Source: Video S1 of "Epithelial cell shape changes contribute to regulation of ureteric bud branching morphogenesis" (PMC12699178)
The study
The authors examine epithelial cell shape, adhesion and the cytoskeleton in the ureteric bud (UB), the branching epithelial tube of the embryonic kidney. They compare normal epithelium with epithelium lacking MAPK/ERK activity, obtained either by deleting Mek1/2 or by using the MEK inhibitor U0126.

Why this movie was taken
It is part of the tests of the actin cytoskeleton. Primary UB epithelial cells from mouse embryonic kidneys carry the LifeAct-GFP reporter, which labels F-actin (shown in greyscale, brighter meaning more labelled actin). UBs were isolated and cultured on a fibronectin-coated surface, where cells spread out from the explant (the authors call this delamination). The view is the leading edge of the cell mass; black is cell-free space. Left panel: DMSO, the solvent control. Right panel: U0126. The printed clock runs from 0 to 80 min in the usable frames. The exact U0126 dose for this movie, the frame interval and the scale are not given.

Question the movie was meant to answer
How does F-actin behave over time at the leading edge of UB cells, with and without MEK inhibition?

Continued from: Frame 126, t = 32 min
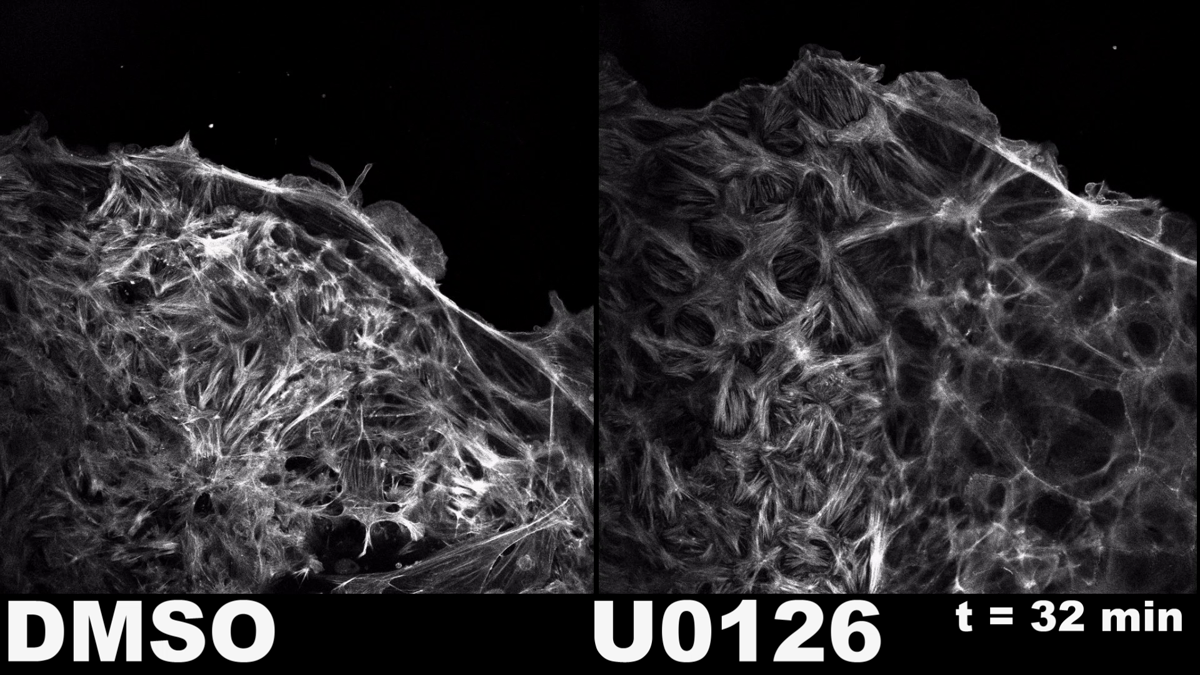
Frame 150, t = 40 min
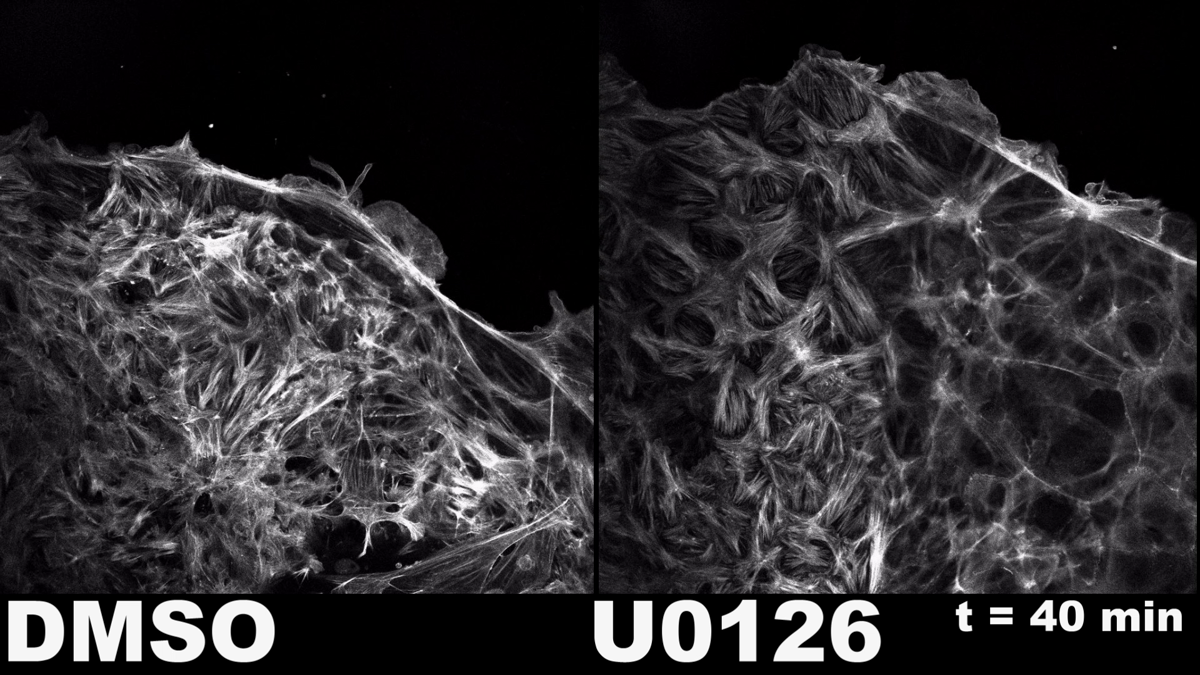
The cells show no change in either condition: every lamellipodium, marginal cable, stress fibre and border is the same although the clock has moved from 32 to 40 min. As before, this is almost certainly a held image with an updated label and not stabilised actin, which supports placing the last remodelling, including the smooth, rounded DMSO lamellipodium, in the 32 to 40 min step.

The held image does show how tension may be shared in the U0126 sheet. A thick actin bundle runs inward from near the marginal cable, between the stress-fibre cells and the packed cells, and thinner strands branch from bright foci along it. These foci are probably places where actin from several cells converges, so the packed cells may be mechanically linked to the front. One border among them is beaded, as if junctional actin were gathered into small clusters, but without a cadherin or myosin marker neither adhesion nor pulling force can be read from this.

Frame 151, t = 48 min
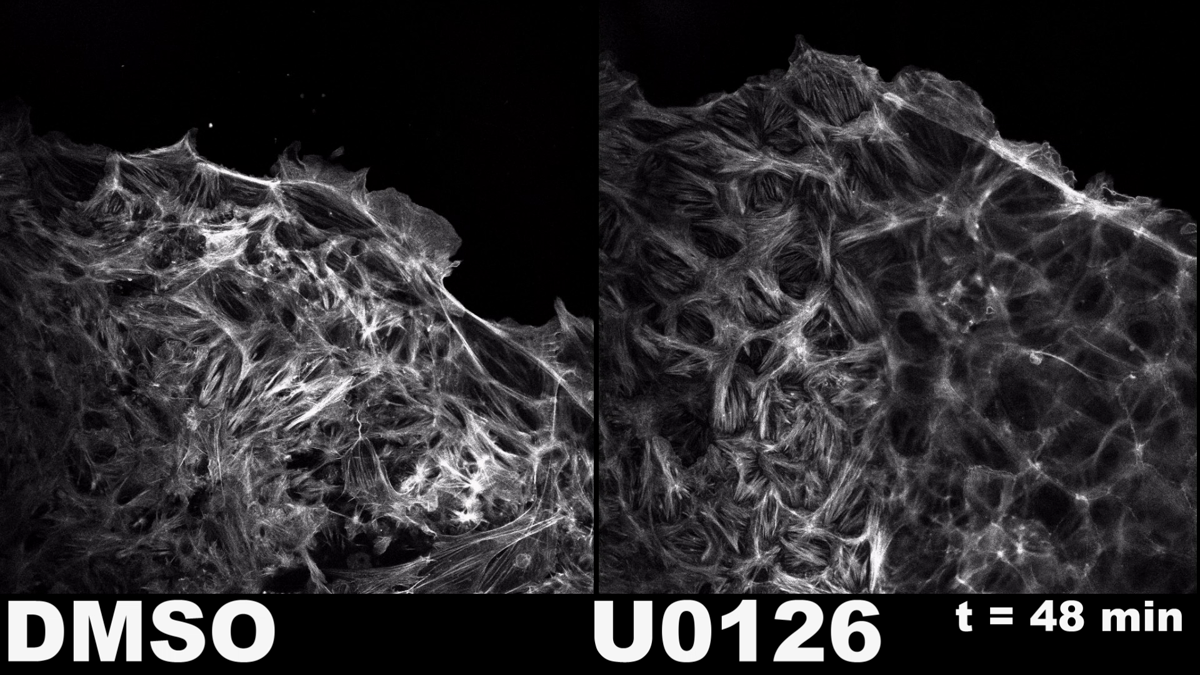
The DMSO front is loosening its shared cable where it protrudes. The F-actin cable has thinned and splayed behind the large lamellipodium, which has spread farther out with a scalloped edge, and fibres now fan toward it. Branched actin assembly may be winning there as local contraction relaxes. The cable stays bright on either side, so my view that it outlasts protrusions holds only in places.

The fan-shaped cell's straight apical strand has become wavy, a sign of lost tension, probably because an attachment slipped. Its concave arcs have given way to ragged, actin-rich fringes in the narrower gap, so closure has resumed.

In U0126, lamellipodia also broaden ahead of a largely persistent cable, so protrusion continues under the inhibitor. Most stress-fibre patches remain, but the inward bundle has faded and several long, straight lines among the packed cells are gone, leaving hazier polygonal outlines. These connections may have relaxed, or the focus shifted, so the link to the front is less certain.

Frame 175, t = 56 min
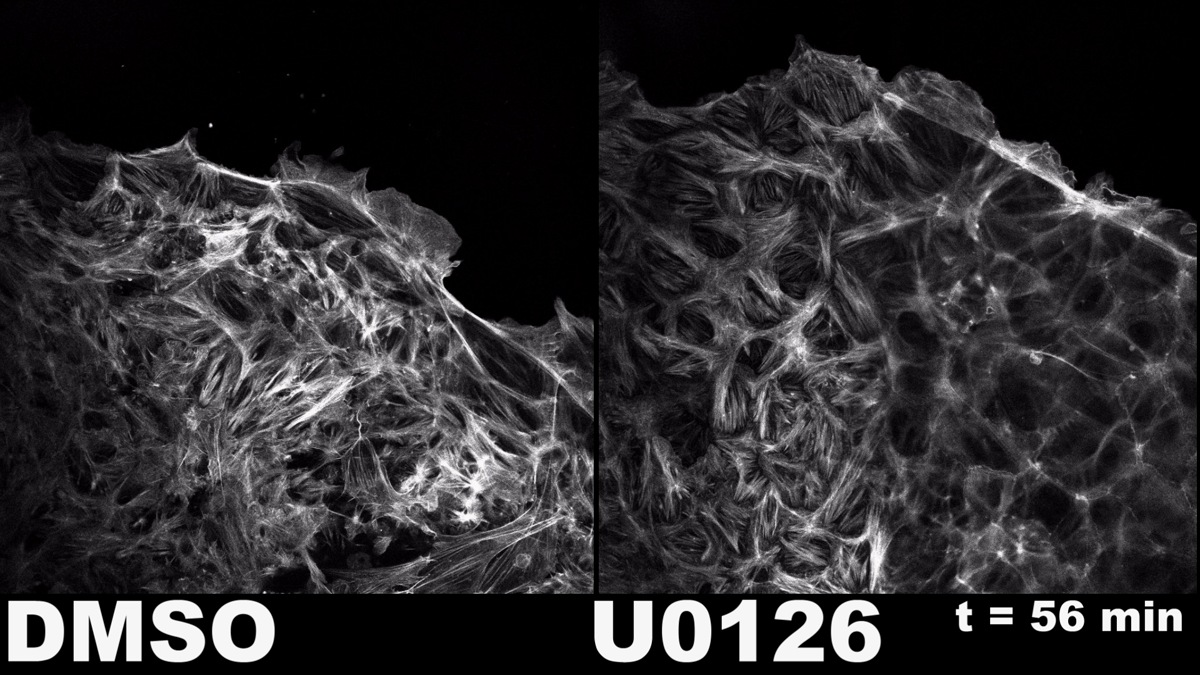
The cells show no change in either condition: every lamellipodium, marginal cable, stress fibre and border is the same although the clock has moved from 48 to 56 min. This is one held image and not stabilised actin. It first appeared just as the clock turned to 48 min, and images have been replaced at regular intervals, so the 56 min label has most likely arrived slightly ahead of its own image. The loosening of the DMSO cable and the fading of the inward U0126 bundle therefore belong to the single 40 to 48 min step.

The held image does show that the packed U0126 cells gather actin into star-like foci where several borders or fibres meet. In other epithelia, actin and myosin concentrate at such multicellular vertices and balance pull between neighbours, so these may be points of shared tension. Beside a wide, dark cell, a border carries a comb of short actin bundles, like the row seen earlier, possibly fibres anchoring end-on at a junction. Without junction or adhesion markers, the foci could equally be basal structures.

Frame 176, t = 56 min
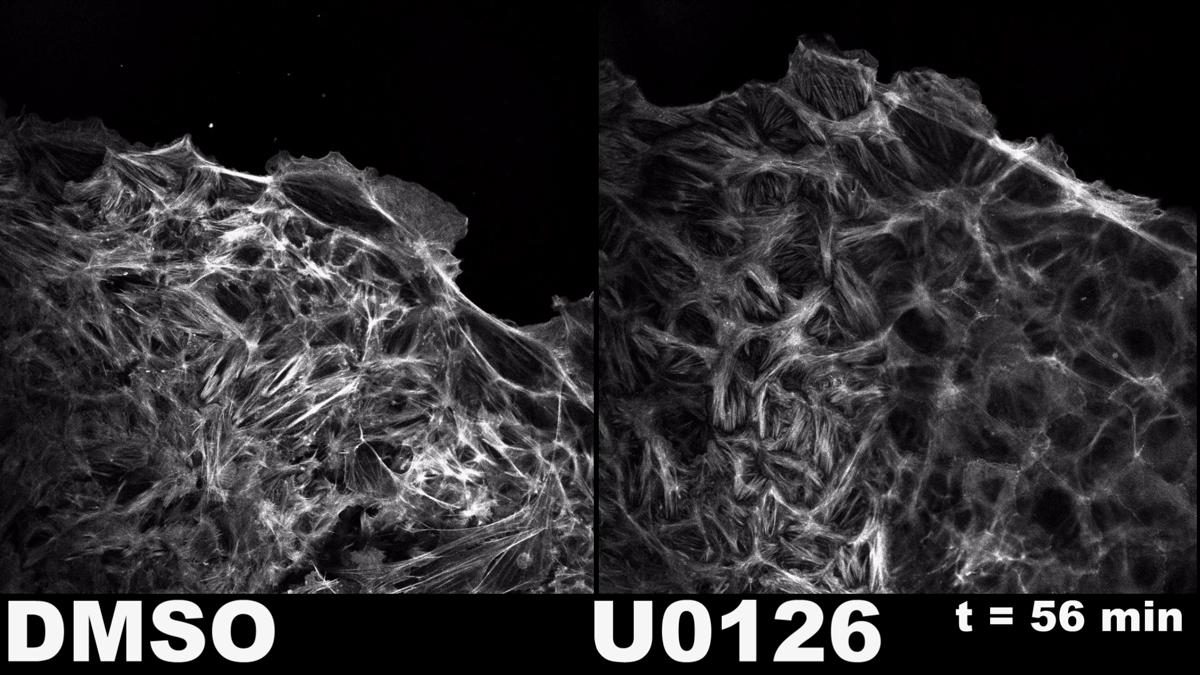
The DMSO front is rebuilding its cable around a spreading cell. Two actin bundles, one ahead and one behind, now enclose a lens-shaped front cell with thin parallel stress fibres, so tension that ran along one line is probably shared along both its borders. The large lamellipodium has flattened and reached slightly farther, and its neighbour has broadened until the two nearly meet, as expected if branched actin still drives spreading. Behind them, the star-like focus has become a forked strand, yet the coarse stress fibres keep their place and direction, suggesting longer-lived matrix attachments. The fan-shaped cell has drawn one flank into a straight bundle, a sign of renewed pull, while the gap fills in beside it but stays open farther back.

In U0126, the cable persists but looks looser, lamellipodia reshape, and stress-fibre patches largely hold. The packed cells lose several star-like foci and a thin, curved strand, so those were not lasting tension points, or they left the focal plane.

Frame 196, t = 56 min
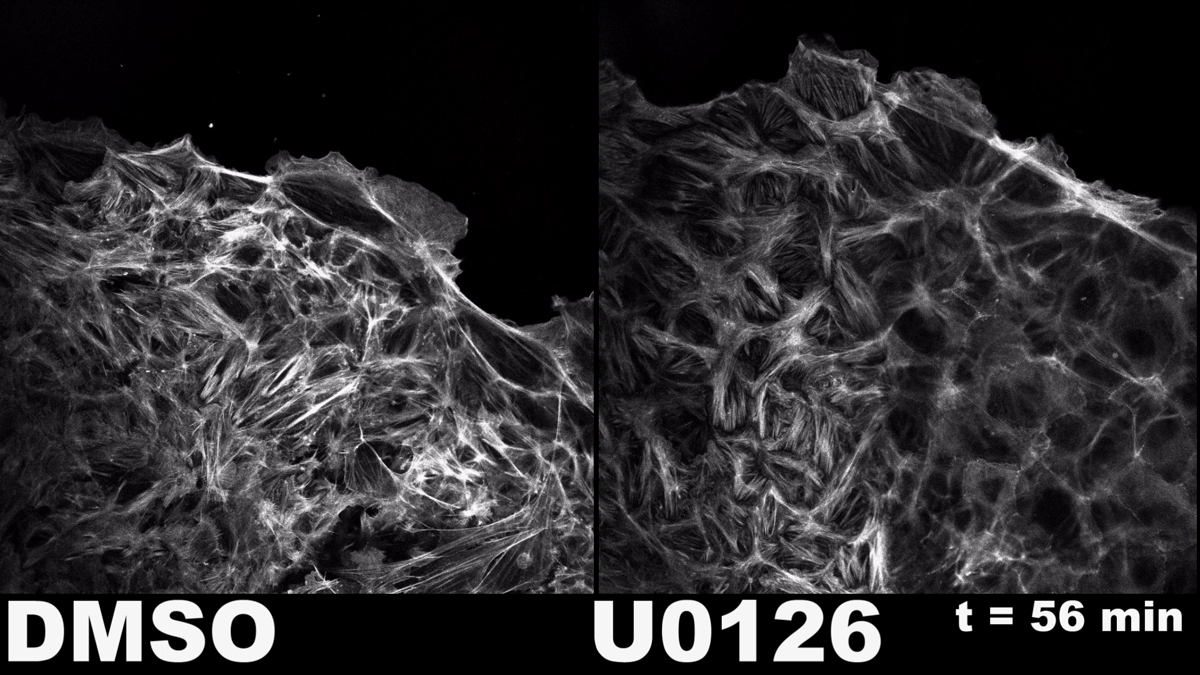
The cells show no change in either condition, and the clock still reads 56 min, so this is the same moment held on screen and says nothing about actin stability or the effect of U0126.

The held image does show how the DMSO front divides its actin. The large lamellipodium contains an even, fine haze of F-actin, as expected of a branched network, and thin fibres radiate into it from a bright focus at its base, where the cable's bundles converge. This focus is probably an adhesion or junction that lets the sheet push outward against the contractile cable. Beyond it, where protrusions are small, the cable curves inward as a smooth arc, as a line under tension does between anchor points. A second elongated front cell there also lies between an outer and an inner bundle, so the paired bundles I described around the spreading cell are not specific to cells with large lamellipodia.

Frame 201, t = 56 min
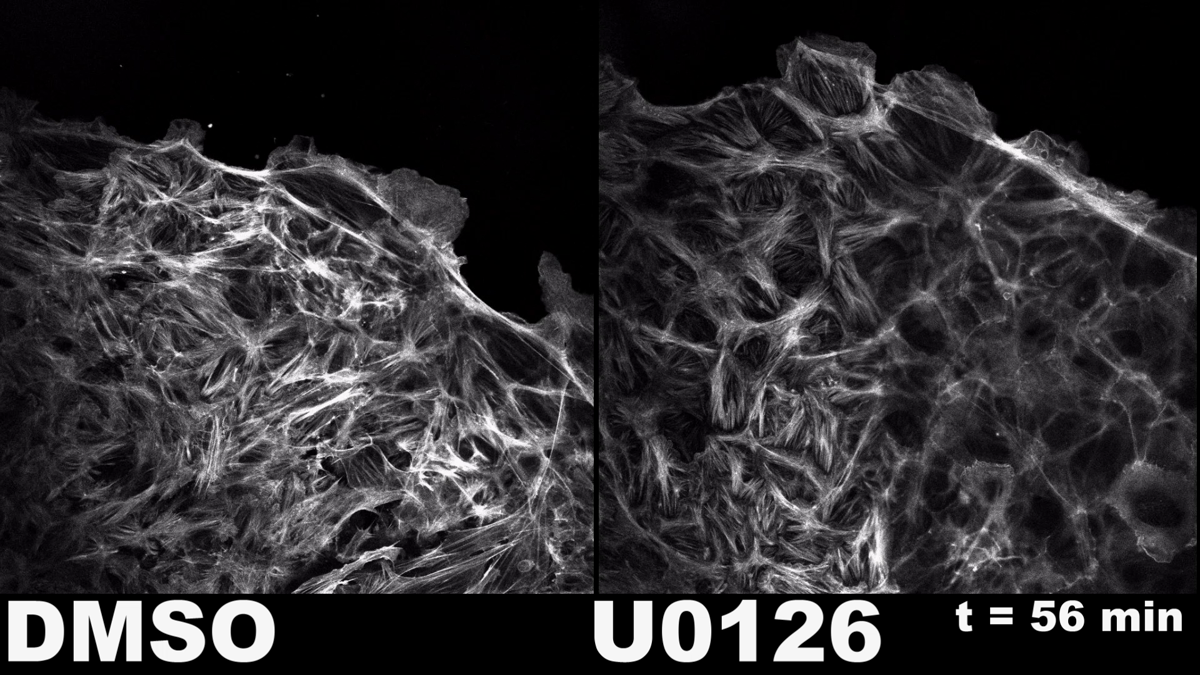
The DMSO front is restoring a more continuous cable as protrusion shifts elsewhere. Pointed projections have shrunk to small, blunt lamellipodia, and the lens-shaped cell's broad sheet has mostly retracted, so the two sheets that nearly met have separated again. Farther along, a low protrusion has grown into a tall one, so cells probably switch branched-actin assembly on and off locally. Deeper in, the forked strand has spread into a looser fan, while the coarse stress fibres keep their general direction. The fan-shaped cell has lost its tall apex and sits lower, as if an attachment slipped, and a broad actin sheet with an arched edge now covers part of the gap.

In U0126, the cable and most stress-fibre patches persist as lamellipodia reshape. Among the packed cells, thin borders sharpen and a wide cell appears with a bright, scalloped rim, perhaps spreading over or under its neighbours, or newly in focus. This step probably belongs to 56 to 64 min.

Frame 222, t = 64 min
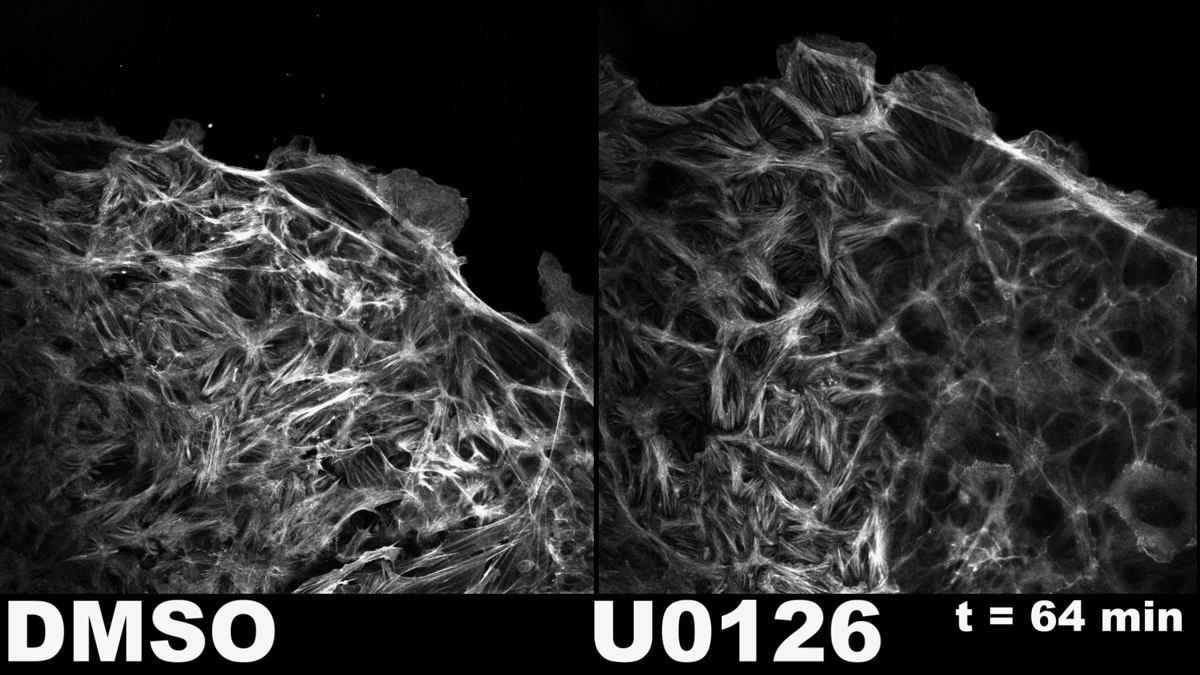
The cells show no change in either condition: every lamellipodium, marginal cable, stress fibre and border is the same although the clock has moved from 56 to 64 min. As before, this is probably a held image with an updated label and not stabilised actin, which supports placing the last remodelling in the 56 to 64 min step.

The held image does show that the packed U0126 cells can make protrusion-like actin inside the sheet. The wide cell has an even actin haze around a dark oval, perhaps where its nucleus excludes actin, and a ruffled lobe on one side, while a smaller cell nearby has a finely toothed edge. In other epithelia, cells behind the front extend cryptic lamellipodia beneath their neighbours, so these may be similar, although apical ruffles are possible. A thin actin strand meets the wide cell's rim at a bright point, probably a junction. If so, contact and protrusion coexist there under MEK inhibition.

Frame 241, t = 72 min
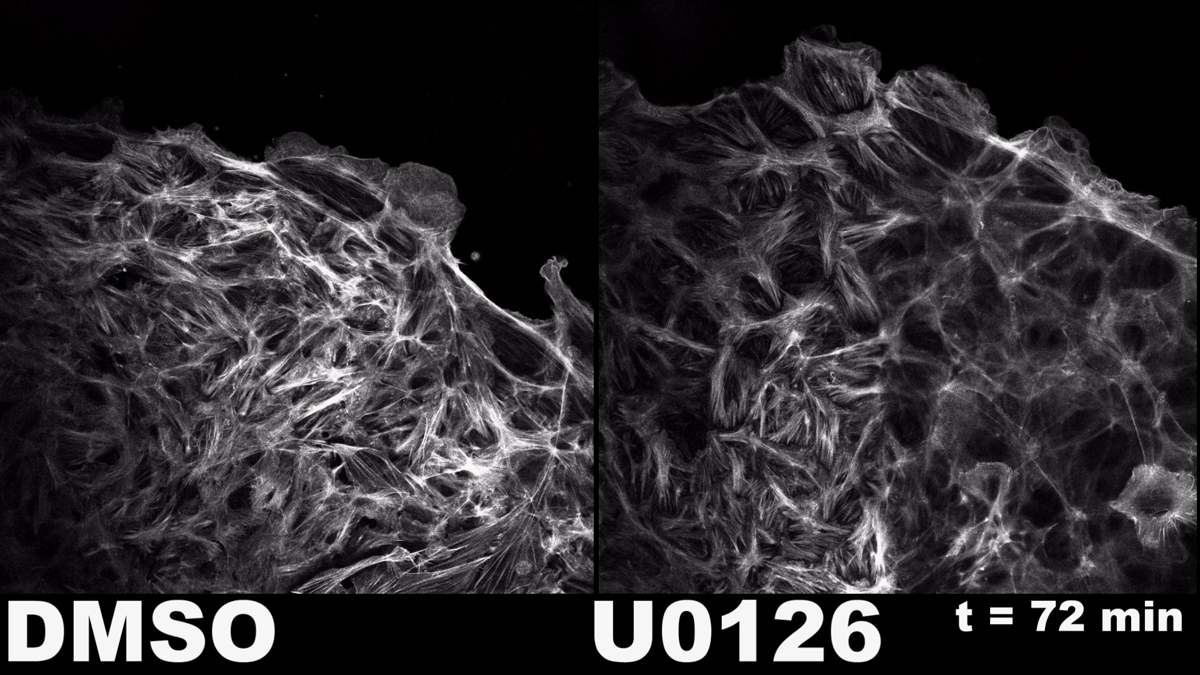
The DMSO cells are closing the gap in their sheet while protrusion at the front shifts between cells. Actin-rich cell edges fill most of the space beneath the earlier arched sheet, and a cell at its border has stretched, with long parallel fibres drawn toward its ends, as if pulled between attachments. At the front, the large lamellipodium has rounded up over a bright, narrowed base and a neighbouring low one has broadened, while the tall protrusion has shrunk to a thin stalk with a curled tip, probably a retraction after poor adhesion. The cable stays strong beside the rounded lamellipodium but is less continuous farther away.

In U0126, the wide cell has contracted into a smaller, brighter star with spiky edges, probably retracting between remaining attachments, so its spread was temporary. Lamellipodia ahead of the cable have broadened as the cable splays and dims, much as the DMSO cable did earlier. Cable loosening alongside protrusion is therefore not specific to uninhibited cells. Most stress-fibre patches persist.

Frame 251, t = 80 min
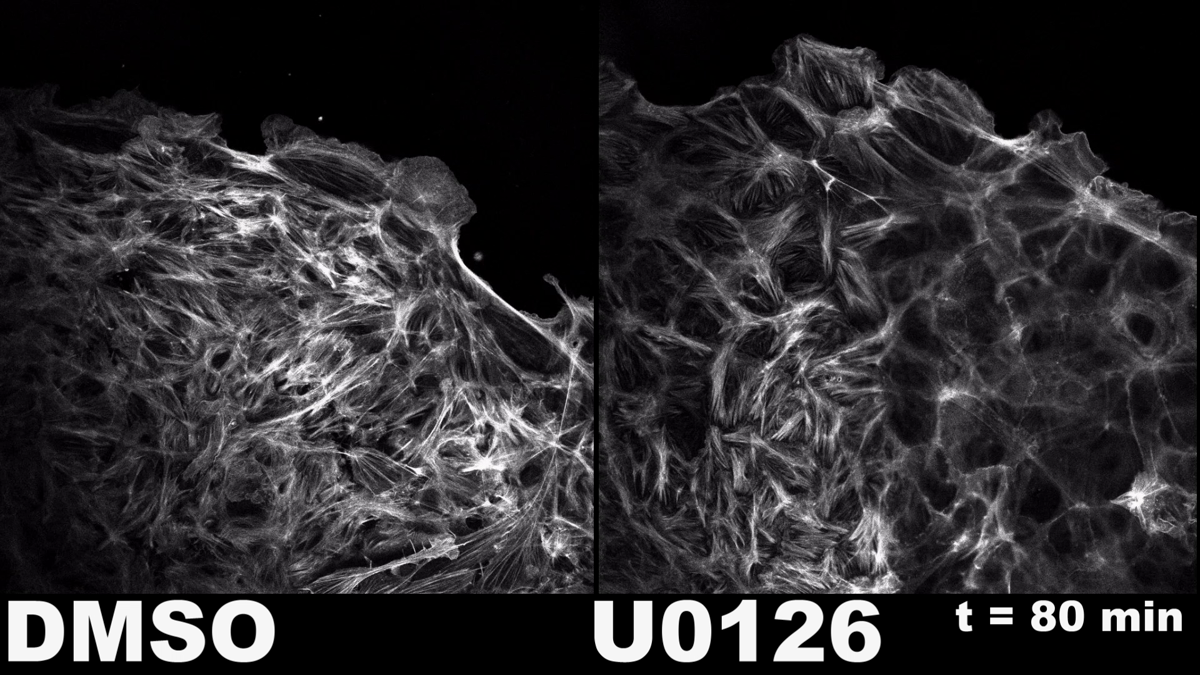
The DMSO front is tightening its cable beside the large lamellipodium: the small spikes there are gone and the edge is now a smooth, bright, concave arc, as expected if myosin pulls actin taut between anchors. The lamellipodium keeps its place with a more scalloped rim, so pushing and pulling still sit side by side. The curled stalk has shortened and thinned, supporting failed adhesion and retraction. Deeper in, loose fibres have given way to a long, straight bundle, while the stretched cell near the gap keeps its parallel fibres.

In U0126, the star-shaped cell has collapsed into a compact, bright cluster, continuing its retraction. The cable is dimmer and less continuous, and some broad lamellipodia ahead of it have become angular. A thin, branched strand has appeared among the largely persistent stress-fibre patches, perhaps a process of a cell lying on the sheet. Packed cells show clearer polygonal outlines, and one has a thick actin ring, through junctional rearrangement or a focal shift. Both sheets have remodelled throughout, but their progress differs: since 0 min the DMSO margin has moved outward by about a seventh of the field's height, the U0126 margin by only about a fiftieth. MEK inhibition does not stop actin dynamics here, but this field's protrusions win little ground.

